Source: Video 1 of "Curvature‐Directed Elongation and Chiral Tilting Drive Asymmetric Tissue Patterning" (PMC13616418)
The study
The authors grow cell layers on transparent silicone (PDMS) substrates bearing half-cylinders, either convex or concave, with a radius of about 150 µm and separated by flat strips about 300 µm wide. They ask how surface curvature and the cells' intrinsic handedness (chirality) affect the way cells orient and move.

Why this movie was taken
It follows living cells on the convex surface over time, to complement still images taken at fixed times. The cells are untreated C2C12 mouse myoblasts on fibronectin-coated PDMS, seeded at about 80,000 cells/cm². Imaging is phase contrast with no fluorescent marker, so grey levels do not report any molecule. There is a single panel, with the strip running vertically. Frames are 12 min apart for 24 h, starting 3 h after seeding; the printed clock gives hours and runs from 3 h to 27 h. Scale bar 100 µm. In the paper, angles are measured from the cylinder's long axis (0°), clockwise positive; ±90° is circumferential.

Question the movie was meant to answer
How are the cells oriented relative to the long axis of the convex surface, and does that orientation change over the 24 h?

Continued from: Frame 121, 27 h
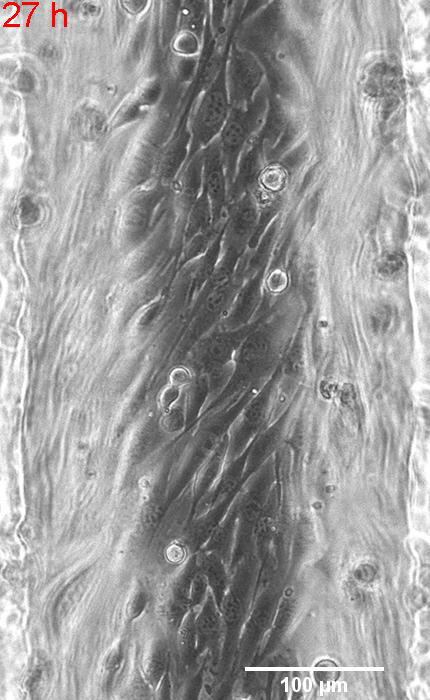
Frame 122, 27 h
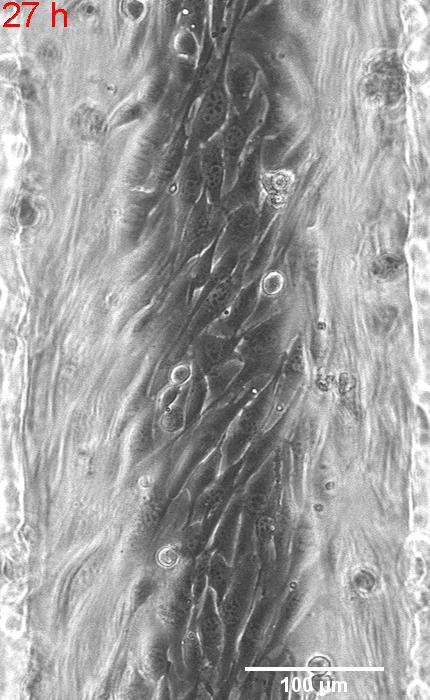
The myoblasts lose one more cell while the daughters of recent divisions rejoin the layer. The upper-margin sphere beside the granular remains turns lobed and granular without separating into two daughters, so its rounding now looks more like apoptosis, perhaps after failed mitosis, than a delayed division; blebbing alone is not proof, because a lobed neighbour there later smoothed out. The smooth sphere below it is a daughter that has stayed round for about 1.8 h since its division while its sister flattened, so it re-adheres unusually slowly or is failing. The small sphere on the lower crest margin is the condensed remnant of the cell that turned granular at 25 h.

Respreading again runs out of step. The remaining upper-crest sister is losing its rounded shape, and at mid-crest the lower daughter flattens and darkens while the upper one stays spherical, probably because the two re-adhere at different rates.

Beside mid-crest, a spread cell now stands out as a tapered, clockwise-tilted spindle, and its neighbours keep the same lean. The oblique order therefore survives this loss and turnover too, but its persistence alone still cannot separate handedness from alignment passed between neighbours.

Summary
C2C12 myoblasts grip fibronectin, elongate by actomyosin tension and align with neighbours as they crowd; curvature and cytoskeletal handedness may bias the direction they share. At 3 h the cells are sparse, spread in mixed directions, and crawl individually through 6 h. Divisions around 8-9 h add cells, and one patch on the upper-mid crest already leans about 20° clockwise while the rest stays mixed. By 12-14 h gaps are closing and the clockwise tilt recurs in more groups. At 16-17 h slender parallel bundles form on the lower crest while mid-crest and the upper end temporarily lose order as cells broaden. Order returns to the upper end by about 18 h and mid-crest by 20-21 h, probably through crowding and contact guidance. Many divisions follow, most noticeably at 23-26 h. Dividing cells round up, often on retained tethers, and most daughters that could be followed respread near the axis or clockwise. Some cells turn lobed and granular and condense, probably dying. At 27 h a dense, clockwise-leaning layer remains, still turning over.

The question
The orientation changes from mixed to oblique. At 3 h axial, clockwise and nearly circumferential cells coexist: the order of the crest, on a scale from 0 (random) to 1 (parallel), is only about 0.1. It reaches about 0.3 by 14-15 h, dips to about 0.24 at 16-17 h, is about 0.4 at 21-22 h and 0.5 from 23 h on. The mean angle is about +28° at 15 h, falls to about +14° at 20 h, and holds at +20 to +22° from 21 to 27 h, steepest just above and around mid-crest (about +28°) and about +15° toward the ends. The cells therefore prefer a direction near the long axis but settle clockwise of it, and the tilt persists through many divisions. The direction is clear for the crest; the flanks are out of focus.

Known work fits this: airway smooth muscle cells lie at a curvature-dependent angle on convex tubes but perpendicular to the axis on concave ones (PMC8505749), and C2C12 cells tilt clockwise from the long axis of flat rectangular patterns (PMC12677580). The companion concave movie, measured the same way, starts near the circumference and turns to about -45 to -50°, again clockwise from its starting direction. That suggests curvature sets the preferred direction and handedness turns cells away from it, but with one strip of each kind and no chirality-perturbed control it is not proof, and the side from which the strip is viewed is not stated.

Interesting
1. Respreading can correct division direction. The mid-crest pair divided near the circumference at 21 h, pivoted, and flattened near the axis by about 22.5 h. This suggests that neighbours or adhesions store orientation; in other cells retraction fibres guide daughters back to the mother's footprint (PMC7614879). Yet the axial migrator divided at 11 h into daughters tilted anticlockwise while neighbours were sparse. I am moderately sure; only a few pairs were followed. Test: label nuclei and actin, track mother, division and daughter angles, and compare isolated with crowded cells or ablate the tethers.

2. Sisters often flatten out of step, for example on the lower and upper crest at 25-27 h; one upper-margin daughter stays round about 1.8 h after division. Unequal inheritance of adhesions or tethers could explain it. The delay is clear in several pairs; its cause is a guess. Test: image paxillin and retraction fibres through division.

3. Order does not grow smoothly. It starts as one clockwise patch, is lost at mid-crest and the upper end around 16-17 h, and returns, leaving the tilt steepest around mid-crest. Local density, an early chance alignment or a handed flow could set it. I am fairly sure of the pattern, unsure of its cause. Test: map angle, density and velocity over many strips, and perturb actin chirality or cell-cell adhesion.

